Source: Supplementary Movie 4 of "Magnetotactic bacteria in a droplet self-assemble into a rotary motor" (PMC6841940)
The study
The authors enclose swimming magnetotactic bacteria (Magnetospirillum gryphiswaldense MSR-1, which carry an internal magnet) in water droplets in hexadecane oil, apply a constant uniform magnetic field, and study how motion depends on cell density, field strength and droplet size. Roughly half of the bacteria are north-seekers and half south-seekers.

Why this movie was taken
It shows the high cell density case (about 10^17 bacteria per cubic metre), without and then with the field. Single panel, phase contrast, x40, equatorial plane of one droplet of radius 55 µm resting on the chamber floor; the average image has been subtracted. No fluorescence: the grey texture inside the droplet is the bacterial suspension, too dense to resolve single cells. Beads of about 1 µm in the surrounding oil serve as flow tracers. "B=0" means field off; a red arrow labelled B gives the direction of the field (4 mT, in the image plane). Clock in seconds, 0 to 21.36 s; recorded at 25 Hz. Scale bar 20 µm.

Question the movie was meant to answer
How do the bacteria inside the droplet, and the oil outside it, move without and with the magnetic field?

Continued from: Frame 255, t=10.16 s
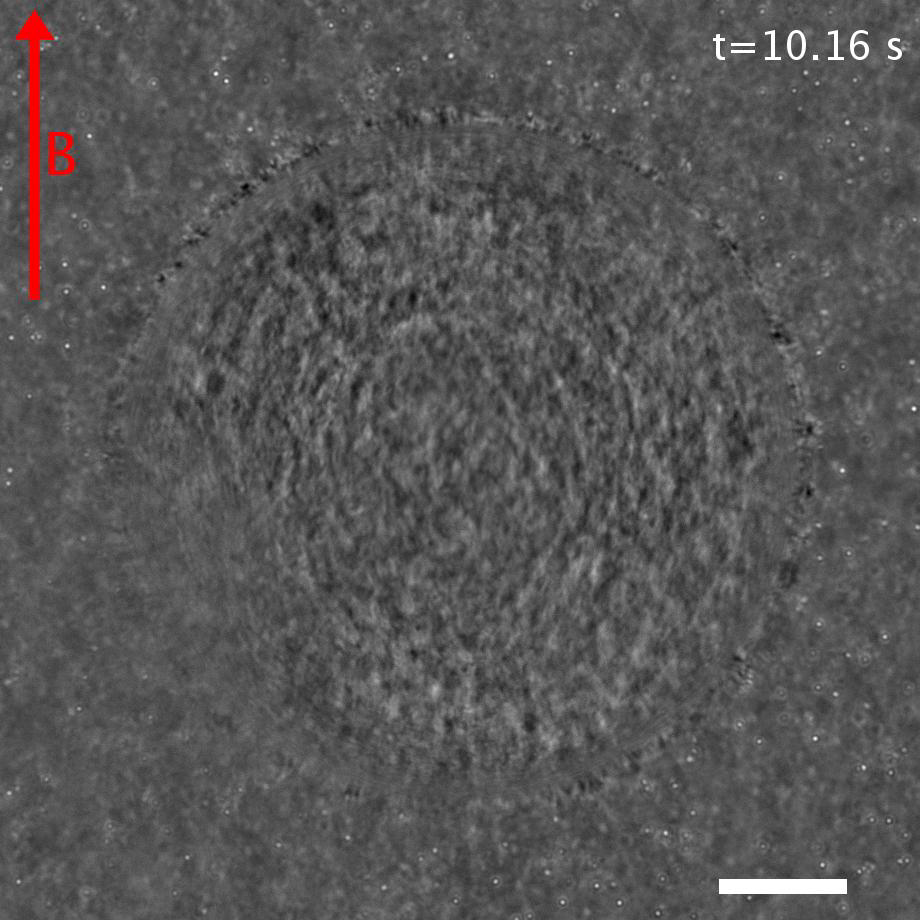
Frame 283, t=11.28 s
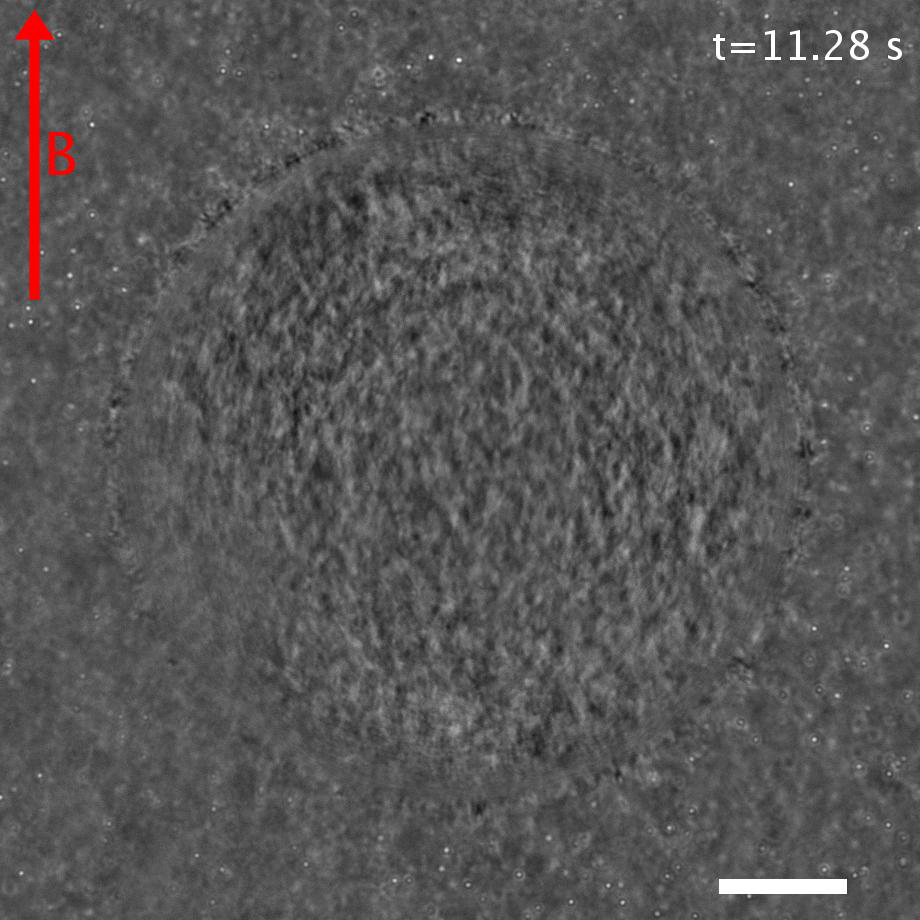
The *Magnetospirillum* rotor keeps its clockwise sense but has begun to slow: the texture inside drifts at about 7 µm/s, down from nearly 9, and the oil's net rotation weakens with it. Near the equator on the flank away from the field arrow, two dark bodies at the interface slide about 3.3 µm against B in 1.12 s, or 3 µm/s, while likely bead matches on the arrow flank advance about 2 to 3.5 µm along B. Farther toward the pole opposite the arrowhead, one interface body barely moves because it sits where two currents meet: the flank's clockwise flow and an anticlockwise flow coming from the pole, where nearby oil runs at 4 to 7 µm/s. That polar counterflow is stronger than before, so more of the droplet's drive is being cancelled along the rim.

Inside, the concentric arcs break up and re-form at different radii within a few tenths of a second, faster than the vortex could turn, so they do not mark lasting bands of cells. Dark patches persist on both sides of the arrowhead pole, so any crowding there is broad, while rotation continues as the fine pattern is constantly replaced.

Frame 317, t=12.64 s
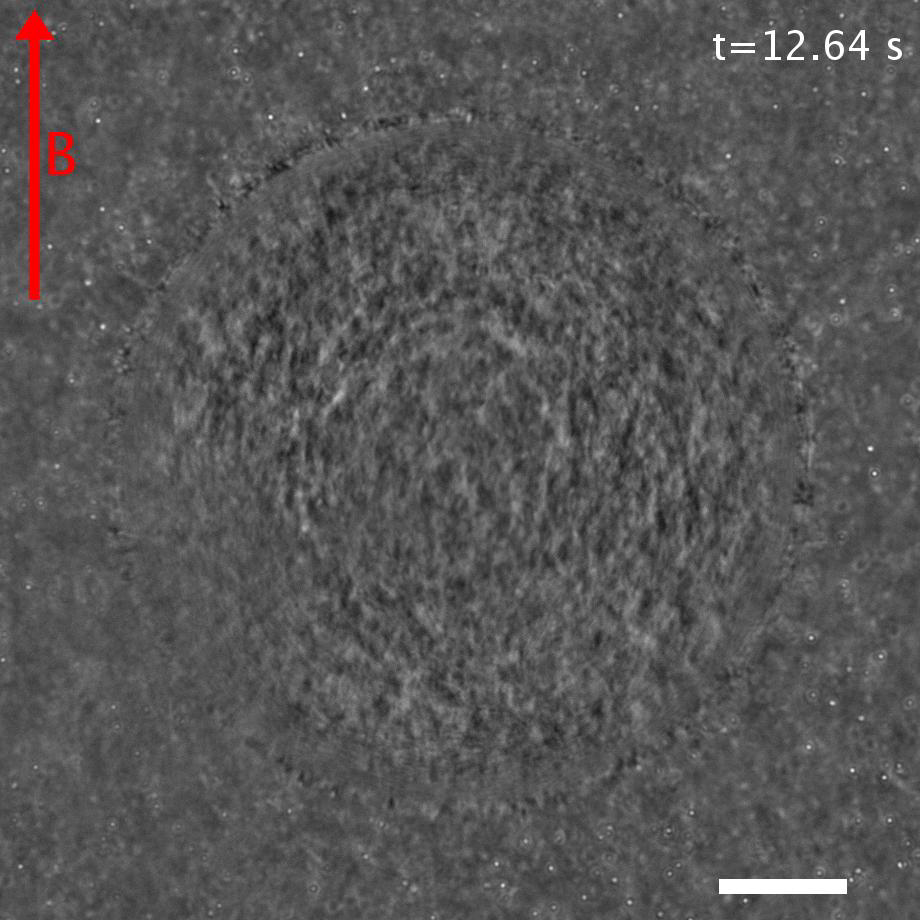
The *Magnetospirillum* rotor keeps turning clockwise at a steadier pace, about 7.4 µm/s inside, and the oil shows how its drive is divided round the rim. On the flank away from the field arrow, the beads nearest the droplet move about 2.5 to 3 µm against B in 1.36 s. Those farther round and farther out move about 1.5 µm, and more distant ones about 1 µm. Part of that drop comes from position rather than distance, because beads farther round approach the junction with the polar counterflow: at the pole opposite the arrowhead, oil close to the droplet moves anticlockwise at up to about 6 µm/s. The stationary floor may absorb some torque as well.

The interface itself moves about 4 µm/s along B on the arrow flank and 3 to 4 µm/s against B on the other.

Inside, curved streaks keep replacing one another, and a pale arc about 20 µm from the centre crosses the field axis at the end. Since such arcs also appeared without the field, the vortex is shown by the steady clockwise drift of the texture rather than by their shape.

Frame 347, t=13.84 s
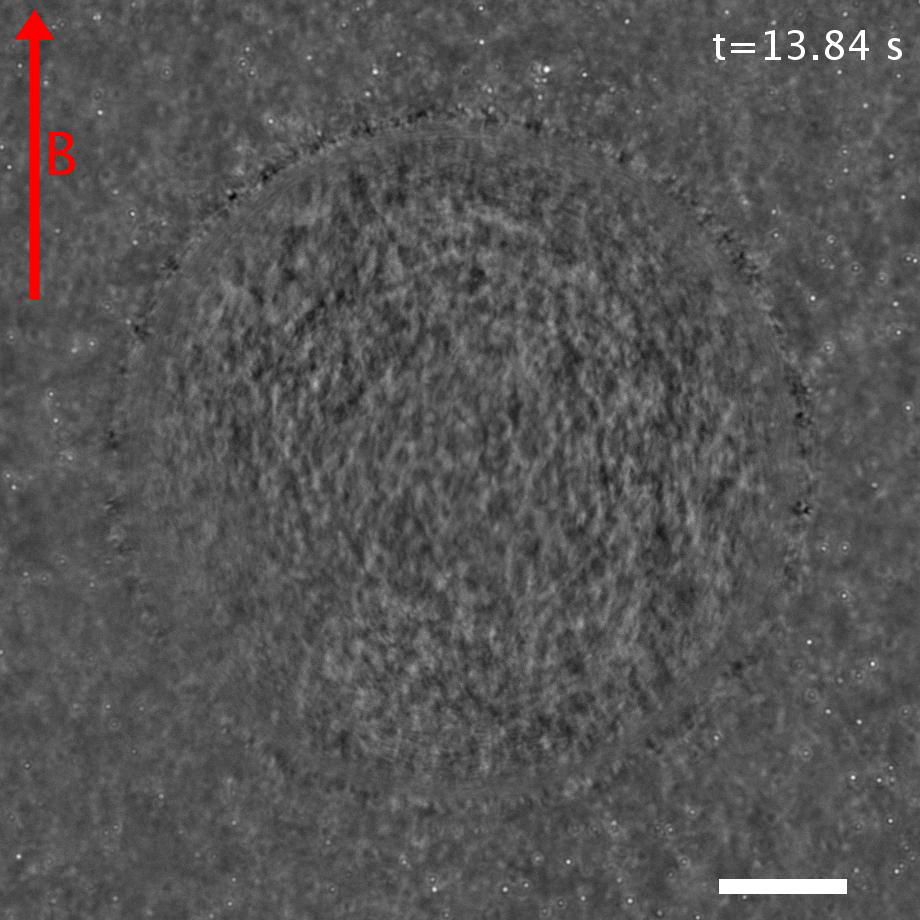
The *Magnetospirillum* rotor still drives the oil clockwise, but unevenly. The interface on the field-arrow flank advances about 5 to 6 µm/s along B, while the clearest body on the opposite flank slides only about 2.3 µm against it in 1.2 s. Beads off that slower flank lag at roughly 1 to 2 µm, because the flow there runs into the anticlockwise current leaving the pole opposite the arrowhead.

Inside, the texture still drifts clockwise at about 7 µm/s, so core and oil turn the same way. The arcs around a finer-grained centre become less distinct, and diagonal streaks appear on the arrow flank toward the arrowhead pole, leaning clockwise of B along the local wall direction. If these were cell bodies, magnetic torque on that group would act anticlockwise, against the rotor. Cells tilted the other way elsewhere must then outweigh them. The core's own clockwise shear would tip freely carried cells clockwise and so cannot supply that tilt; cells crowded along the wall just clockwise of each pole, lying anticlockwise of B, could.

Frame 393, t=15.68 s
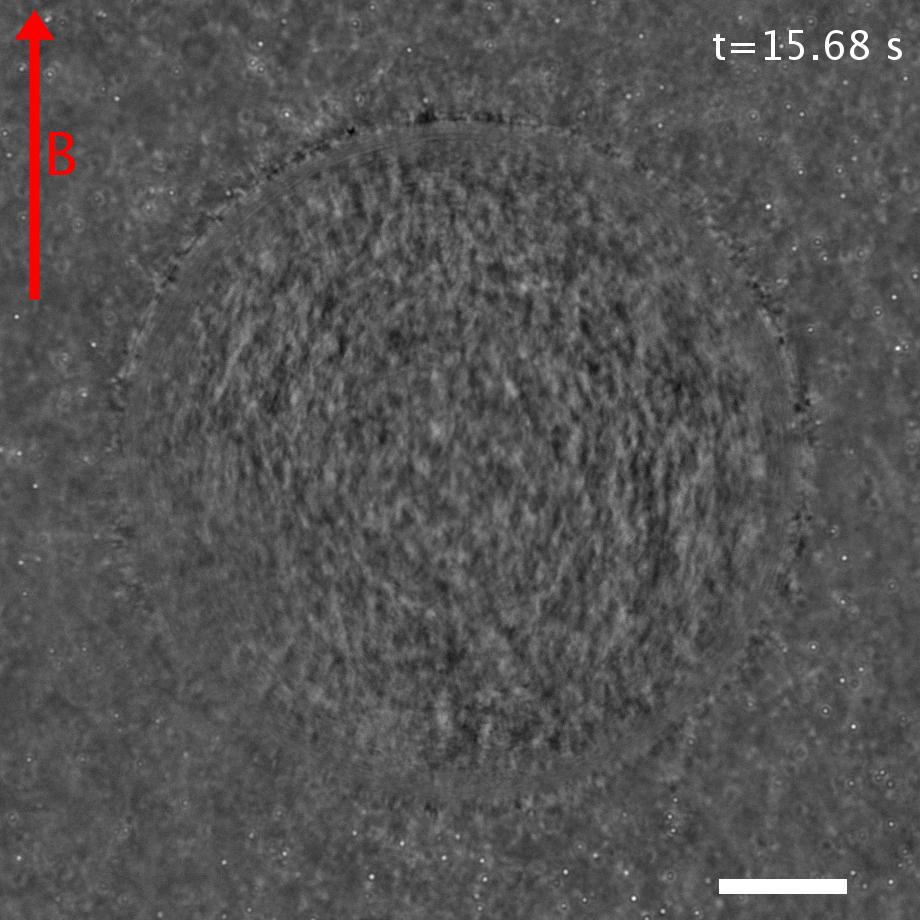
The *Magnetospirillum* rotor still turns clockwise but has slowed markedly: the texture inside drifts at about 5 µm/s, down from 7. Likely interface matches on the field-arrow flank advance 8 to 9 µm along B in 1.84 s, while bodies just below the equator on the opposite flank creep about 1 µm or less against it and nearby oil beads move 1 to 1.6 µm. At the pole opposite the arrowhead the counterflow has strengthened instead: the interface runs anticlockwise at about 10 µm/s and nearby oil at 4 to 6 µm/s. The droplet outline and some distant beads stay put, so drift does not explain this. The polar current now pushes farther up the slow flank and cancels more of the rotation there.

At that pole, the dark patch now lies anticlockwise of the axis with a paler patch clockwise, so the stable clockwise displacement I inferred earlier does not hold. If the patch is crowded seekers, their move across the axis would weaken the off-axis thrust that feeds the core, which fits the slowing but is not proved by it.

Streaks toward the arrowhead lean in roughly mirrored directions on the two flanks, following the wall, so if they are tilted cells, their torques would largely cancel and only a small imbalance turns the oil.

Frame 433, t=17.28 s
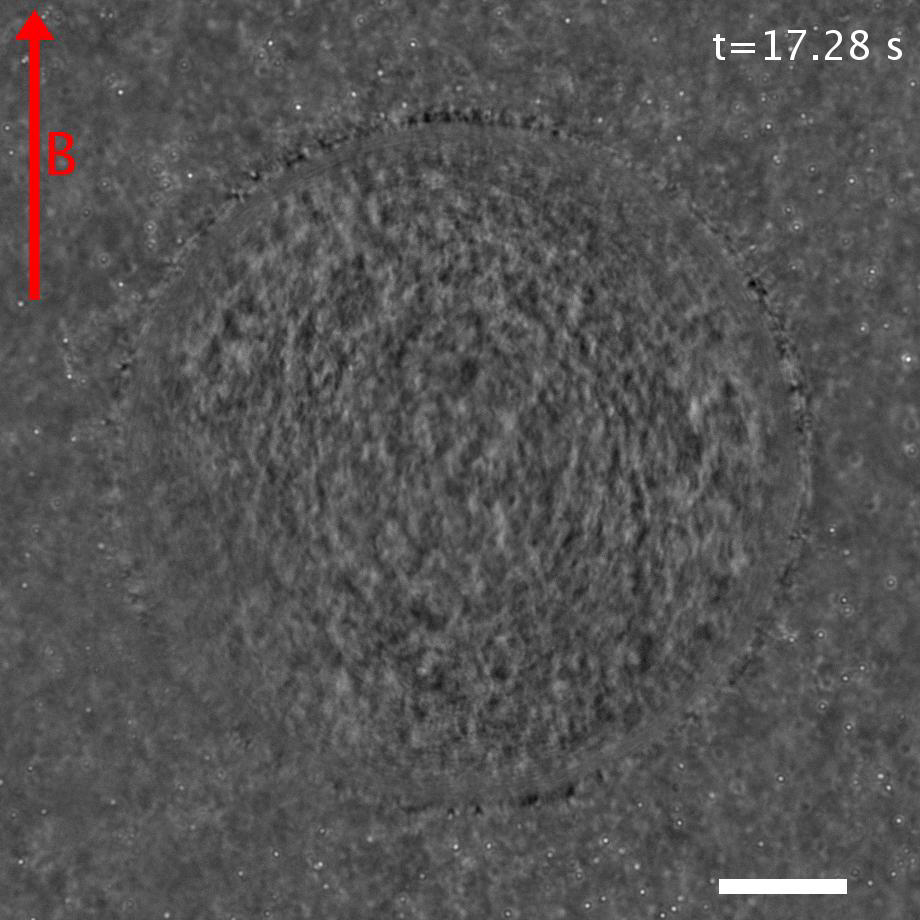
The *Magnetospirillum* rotor is at its weakest since it formed: the texture inside drifts clockwise at only about 4 µm/s, half its earlier speed. The flank away from the field arrow is split. Toward the arrowhead, interface bodies still slide at 4 to 5 µm/s against B, but they slow to about 2 µm/s at the equator, and just below it the surface stands still or edges back. The arrow flank holds 3 to 4 µm/s along B, and beads across the arrowhead pole move about 2 µm in 1.6 s clockwise, so that pole's surface no longer runs backward. The pole opposite the arrowhead does, with nearby oil moving anticlockwise at 3 to 7 µm/s, and the reversed motion reaches into the suspension just inside the wall. Net oil rotation has almost gone, because this strong local counterflow offsets the flanks.

The dark patch at that pole stays on the anticlockwise side, so a relocated crowd of seekers may be feeding the counterflow rather than the core.

Inside, arcs surround the droplet's middle at 17.0 s, but a small ring pattern lies about 14 µm nearer the arrowhead 0.28 s later. Out-of-focus cells could produce such rings by diffraction, or crowded swimmers may form brief swirls.

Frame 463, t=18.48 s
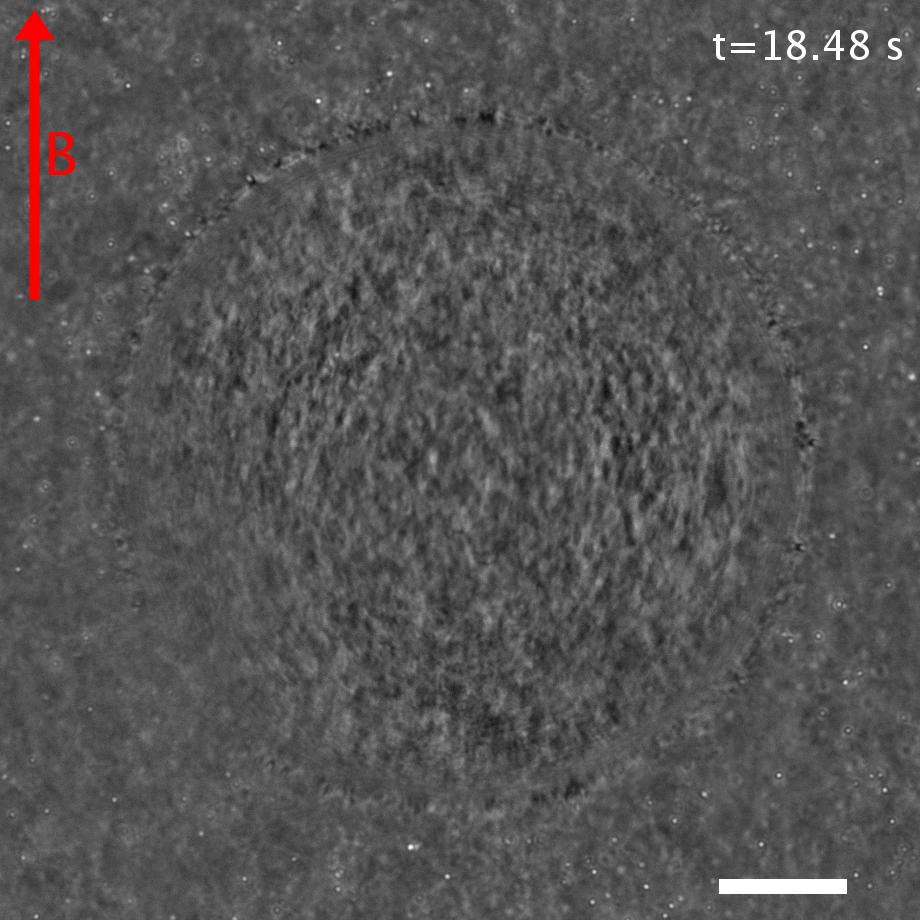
The *Magnetospirillum* rotor is recovering: the texture inside drifts clockwise at 5 to 7 µm/s and rising, and the oil's net rotation returns with it. Its surface still does not move like a rigid shell. On the flank away from the field arrow, two likely interface matches between the equator and the arrowhead slide about 6 µm against B in 1.2 s, and oil beads about 10 µm off the surface there follow by roughly 3 µm. Just below the equator, a likely interface match moves only about 2 µm and beads close by 0.5 to 1 µm. This slow sector has appeared before, and it has a cause: it lies where the clockwise flank flow meets the anticlockwise current from the pole opposite the arrowhead, still about 2 to 5 µm/s in the oil. Fluid arriving from both sides must leave outward, inward, or out of the imaged plane. The arrowhead pole now moves clockwise with the flanks, so only one pole opposes the rotor.

Inside, the small ring near the arrowhead is gone within 0.2 s; wider arcs around the middle follow, then weaken, while flank streaks persist. Cell-scale order is therefore renewed much faster than the droplet turns, leaving the sustained torque as a collective average.

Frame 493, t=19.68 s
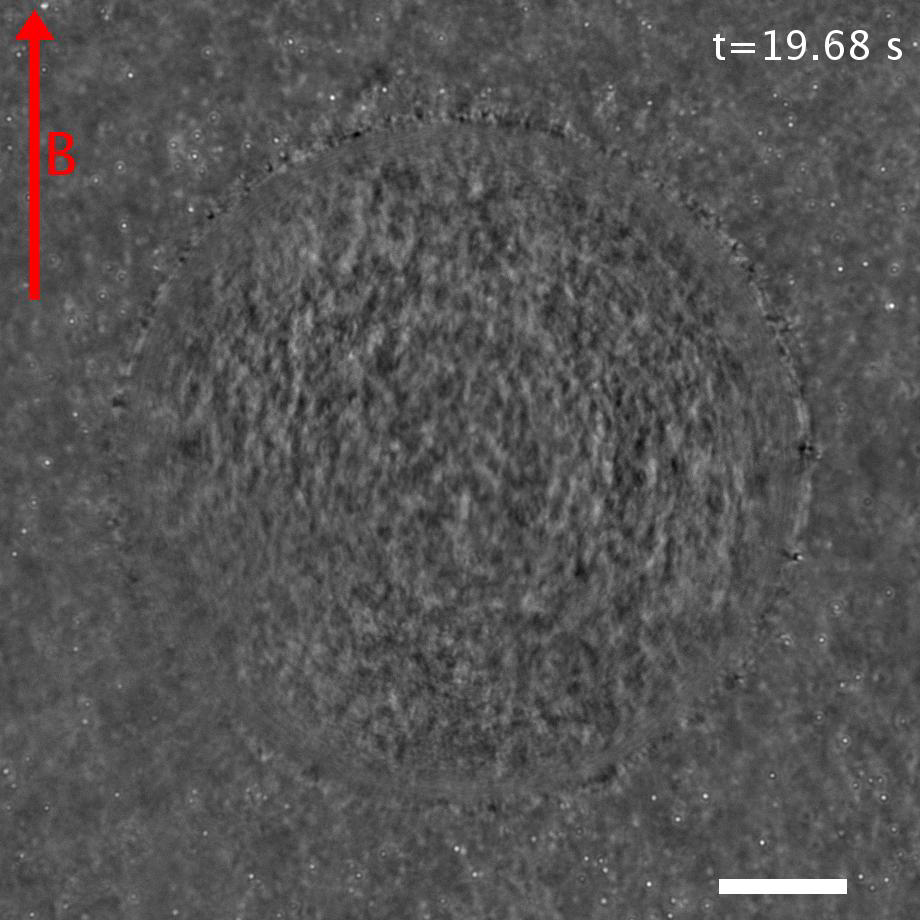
The *Magnetospirillum* rotor has regained most of its speed, with the texture inside drifting clockwise at about 7.5 µm/s. Beads beyond the arrow flank advance about 2.5 to 3.5 µm along B in 1.2 s, one crosses the arrowhead pole clockwise by about 2 µm, and likely matches on the opposite flank's arrowhead side move about 3 µm against B. Below the equator on that flank, two beads shift only 0.5 to 1 µm.

Interface bodies there slow in sequence: about 2 to 3 µm near the equator, 1 to 1.6 µm farther round, and almost nothing beyond. Past that still point the surface moves the other way: from there across the pole opposite the arrowhead, interface and nearby oil run anticlockwise, the oil at up to about 5 µm/s. The still sector is thus the boundary between two cell-driven currents, and dark bodies carried in from both sides collect near it.

Inside, wide arcs sharpen around 19.1 to 19.3 s, then give way to fainter curves around a point nearer the pole opposite the arrowhead. The cells' fine order still turns over without visibly interrupting the rotation.

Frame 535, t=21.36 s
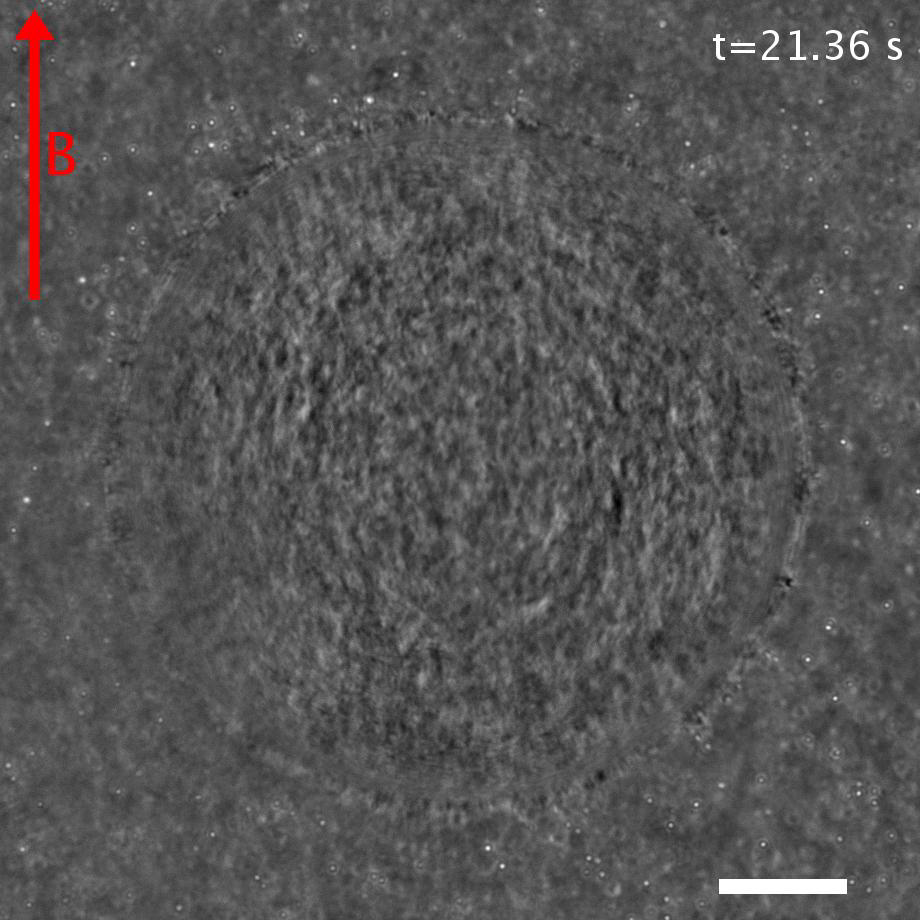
The *Magnetospirillum* rotor is back near full speed when the recording ends, roughly 20 s after the field came on, with the texture inside drifting clockwise at about 8 µm/s. On the flank away from the field arrow, a distinctive interface body below the equator slides about 4 µm against B in 1.68 s, and likely matches for two nearby oil beads move about 3.5 µm along the rim. The slow sector has therefore retreated toward the pole as the core strengthened. At the pole opposite the arrowhead, the counterflow persists but is weaker in the oil, about 1 to 3 µm/s anticlockwise.

Inside, wide arcs stand out at 20.24 s, blur, and partly return, while flank streaks persist, so cell arrangements keep being replaced beneath a steadier collective flow.

Across the movie, swimming alone gave no sustained circulation of cells or oil; adding the field gave both. The core and the oil's net motion are clockwise throughout, and they slowed and recovered together, as expected if one collective drive powers them. Flagella probably drive the flow, while magnetosome chains tilted off B near the poles pass on the field's torque. Individual tilts remain unresolved, and the field is never switched off again here to test reversibility.

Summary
*Magnetospirillum* swimming in a crowded droplet combine two inputs: flagella supply propulsion, and a constant field twists any magnetosome chain held off its axis. With the field off (0 to about 0.8 s), the cells' texture was rapidly replaced with no net drift inside, and tracer beads showed no sustained circulation. The field came on at about 0.84 s. Between 1.0 and 1.7 s the texture drew into streaks along B, and from 1.1 to 1.5 s it began to drift clockwise as one vortex. The core sped up from 3–4 to almost 9 µm/s by about 9 s, fell to about 4 µm/s near 16–17 s, and recovered to about 8 µm/s. Oil on both flanks followed clockwise, mostly at 1–4 µm/s, with interface bodies at 2–8 µm/s. At the pole opposite the arrowhead the interface and nearby oil ran anticlockwise almost throughout; the arrowhead pole did so only at times. Probably, seekers crowd near opposite poles and swim along the wall, driving these counterflows and the clockwise core. Those lying along the wall just clockwise of a pole lean anticlockwise of B, so magnetic torque on their chains would turn the oil clockwise.

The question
The movie answers most of this. Without the field, neither cells nor oil circulate: the interior texture has no net drift and beads shift about half a micrometre in mixed directions. With it, the suspension turns clockwise and beads on opposite flanks move in opposite senses (3.68, 5.2 and 6.32 s), while some distant beads stay put, so stage drift does not explain it. The oil does not turn as round a rigid ball, because polar counterflow opposes the flanks (11.28 and 15.68 s). The field-off stretch is short, single cells cannot be followed, and texture drift mixes fluid motion with swimming. Concentric arcs are no proof of the vortex, since they also appear with the field off (0 s).

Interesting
1. Handedness. This droplet kept one sense throughout. In the study's companion movies, almost all neighbouring droplets also turn clockwise, and reversing the field reverses the core, so chance in each droplet is a poor explanation. Yet a droplet symmetric about the vertical cannot tell B from −B, because half a turn exchanges them; the memory of where seekers had gathered may set the new sense. I am confident of the persistence, not of the cause. Test: switch the field off long enough to mix the cells, then reapply either sign, in resting and suspended droplets.

2. Shifting polar patches. Pale caps at both poles faded after the field came on, and dark patches then moved to either side of the axis (6.32–10.16 and 15.68 s). The core was fastest when both patches lay clockwise of their poles (8.96 s), and slow when the one opposite the arrowhead lay anticlockwise (15.68–17.28 s). They could be crowded seekers whose position sets the torque. Confidence is low, because average subtraction obscures density and recovery came without a clear return of that patch. Test: image fluorescent cells confocally, label a minority to measure tilt and path, and try a single-polarity population.

3. Counter-running poles. Clockwise flank flow met anticlockwise polar flow at nearly still points, where interface bodies collected. The still sector on the flank away from the arrow spread as the core weakened and retreated by 21.36 s. Confidence in the flow pattern is high; that wall-swimming seekers drive it is inferred. Test: track interface beads in three dimensions while varying cell density, field strength and floor contact.

